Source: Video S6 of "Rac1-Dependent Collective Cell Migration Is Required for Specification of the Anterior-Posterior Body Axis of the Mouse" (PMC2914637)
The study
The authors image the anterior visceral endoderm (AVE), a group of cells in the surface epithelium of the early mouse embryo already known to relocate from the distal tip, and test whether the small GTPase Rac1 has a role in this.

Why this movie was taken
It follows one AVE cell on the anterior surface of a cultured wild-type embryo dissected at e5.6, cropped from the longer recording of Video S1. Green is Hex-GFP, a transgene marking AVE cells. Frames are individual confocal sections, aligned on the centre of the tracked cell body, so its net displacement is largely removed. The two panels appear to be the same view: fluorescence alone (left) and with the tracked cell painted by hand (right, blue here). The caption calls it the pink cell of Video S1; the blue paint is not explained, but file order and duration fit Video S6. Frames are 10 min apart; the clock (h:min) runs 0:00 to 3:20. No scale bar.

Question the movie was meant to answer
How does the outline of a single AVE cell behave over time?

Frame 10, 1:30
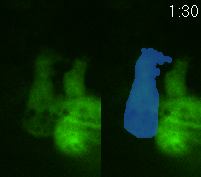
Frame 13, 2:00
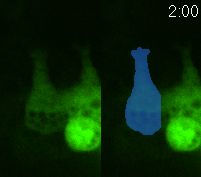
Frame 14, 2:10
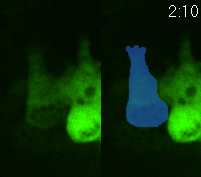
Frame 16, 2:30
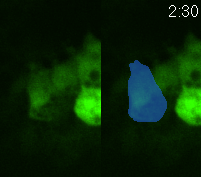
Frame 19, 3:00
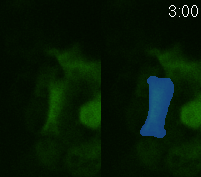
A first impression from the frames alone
A rounded AVE cell with no visible process moves forward relative to the protruding tracked cell. Seen: at 1:40-1:50 the rounded first neighbour lies level with or slightly behind the tracked cell's rear edge. By 2:30 its centre is clearly ahead of that edge, and by 2:40-3:10 it is level with the mid-body, yet no process is visible on it. Measuring against the tracked cell's rear edge reduces the effect of the centring, though that edge also changes shape. Inference: this cell may be pulled or pushed by its neighbours, or may crawl on a basal process outside this section. If carriage is real, a cell's own protrusion is not needed at every moment, which complicates the simple active-crawling reading of the notes.

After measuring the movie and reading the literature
Former leader cell advances after losing its process
In one mouse embryo, one cell at the migrating front pulled in its long process, stayed round and in place for about an hour, then moved forward about one cell diameter with no long process visible; what moved it was not tested.

Three tests this claim needs could not be run: basal sections of the round cell, correction for embryo tilt, and any separation of neighbour traction from the cell's own contraction. What follows is one cell in one embryo.

The first reader saw a bright round cell gain on a protruding AVE cell and asked whether it was carried. The relative movement is real: in S6 its centre goes from 2-3 px behind the tracked cell's rear edge (frames 11-12) to 16-18 px ahead (frames 16-18). But S6 is centred on a cell that is itself shortening.

Video S1, aligned to the distal border, is the better test. S6 starts at S1 1:20 (image matching agreed exactly in 5 of 8 frames), and the round cell is the dark-blue cell of Figure 7B. Its height above the hand-drawn border is flat at 58.3 +/- 2.5 px from 2:20 to 3:20, then 83.8 +/- 2.7 px at 3:50-4:30, about one cell diameter. The tracked rear moves 13.9 px forward, not backward. Against this, the height falls to 74 px at 4:40 before reaching 94-98 px, part of the step is shared with the tracked cell, and a squamous cell drifts the other way, so tissue turning contributes an unknown amount.

The identity changes the story. This was an early leader with a long forked process (S7, Fig S9). No process is painted from 2:20. Painted solidity is 0.92-0.97, against 0.70-0.80 earlier. When the cell first stands clear in the unpainted projection, at 4:30, it is nearly circular (0.90), but that is after the main step; before it the cell merges with neighbours, and at 4:50 the contour is irregular. S7 also seems to miss a process that S1 paints at 1:50-2:10, and late paint may repeat earlier shapes. A long process is unlikely; a short basal one remains possible.

Carriage is therefore inference. Cells ahead protrude and the group is cohesive, but the paper says bodies move after the long-projection phase, which fits delayed contraction equally well.

Figure 7B draws the sequence without remarking on it; Figures S7 and S8 were not opened. A review describes AVE cells as apparently passively displaced without projections, but later and sideways. What is new is the measured process-free advance in one cell. S2 was too crowded to score, and the Rac1-deleted movie shows no obvious advance by eye. It does not challenge active crawling.

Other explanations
1. Centring or shape artefact in S6: against, S1 shows the blue cell +25.5 px and the tracked rear forward, not back. For, shape change inflates S6, most at frame 20. About 0.1 as the whole explanation.
2. Embryo tilt, rotation or growth: for, teal cell drifts distally and marked sideways movement occurs, and on a curved surface tilt changes projected height; not measured. Against, the border stays at row 189-198 and blue moves more than the adjacent tracked cell. About 0.15.
3. Hidden basal process: for, the paper says projections are basal and trailing cells have shorter ones; S7 paints none at 1:50-2:00 while S1 still paints one at 1:50-2:10, so a single section can miss it (assumes equal clocks); during the main step (3:20-4:10) the cell overlaps bright neighbours; the 4:50 contour is irregular. Against, S1 combines 39 sections, and at 4:30 the outline is smooth. Short one 0.4; long one 0.1.
4. Mitotic rounding: for, round and bright, and a pale-yellow cell appears beside it at 4:00. Against, painted round for over 2 h (paint may be repeated), and the paper counts at most two AVE mitoses per embryo. About 0.1.
5. Extruded or dying cell: against, it becomes less round later and keeps its place to 5:50. About 0.05.

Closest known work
Nearest opened: PMC2914637 (source). Same cell drawn in Fig 7B, and body movement after the projection phase is stated. Left as new: the measured stall of about 60 min and then an advance of about one cell diameter with no long process visible, in one cell.
PMC4216468 (passages opened): AVE cells at the boundary are 'apparently being passively displaced', without projections; that is lateral and after arrival, here proximal and before.
PMC3274502 (passages opened): fewer or no protrusions during lateral movement; model applies migration force to each AVE cell.
PMC11511681 (passages opened): role of basal protrusions in migration remains unknown.
Abstracts only: PMC6553843, PMC3042994; PMC6718686, fly border cells restrict protrusions to leaders, so non-protruding members of a migrating group are a known kind.

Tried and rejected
Template matching first gave no output, then 5 of 8 exact hits. Outline detection failed and was redone. S1's left and right panels are not offset identically in every frame, so mapped positions are approximate; heights come only from the painted panel and its own border. Size change of the round cell in S6 rejected because the crop cuts it. Unpainted segmentation at 4:00-4:20 failed because the cell merges with neighbours. S2 could not be scored. S11 was judged by eye; with no protruding leaders it cannot separate carriage from crawling.

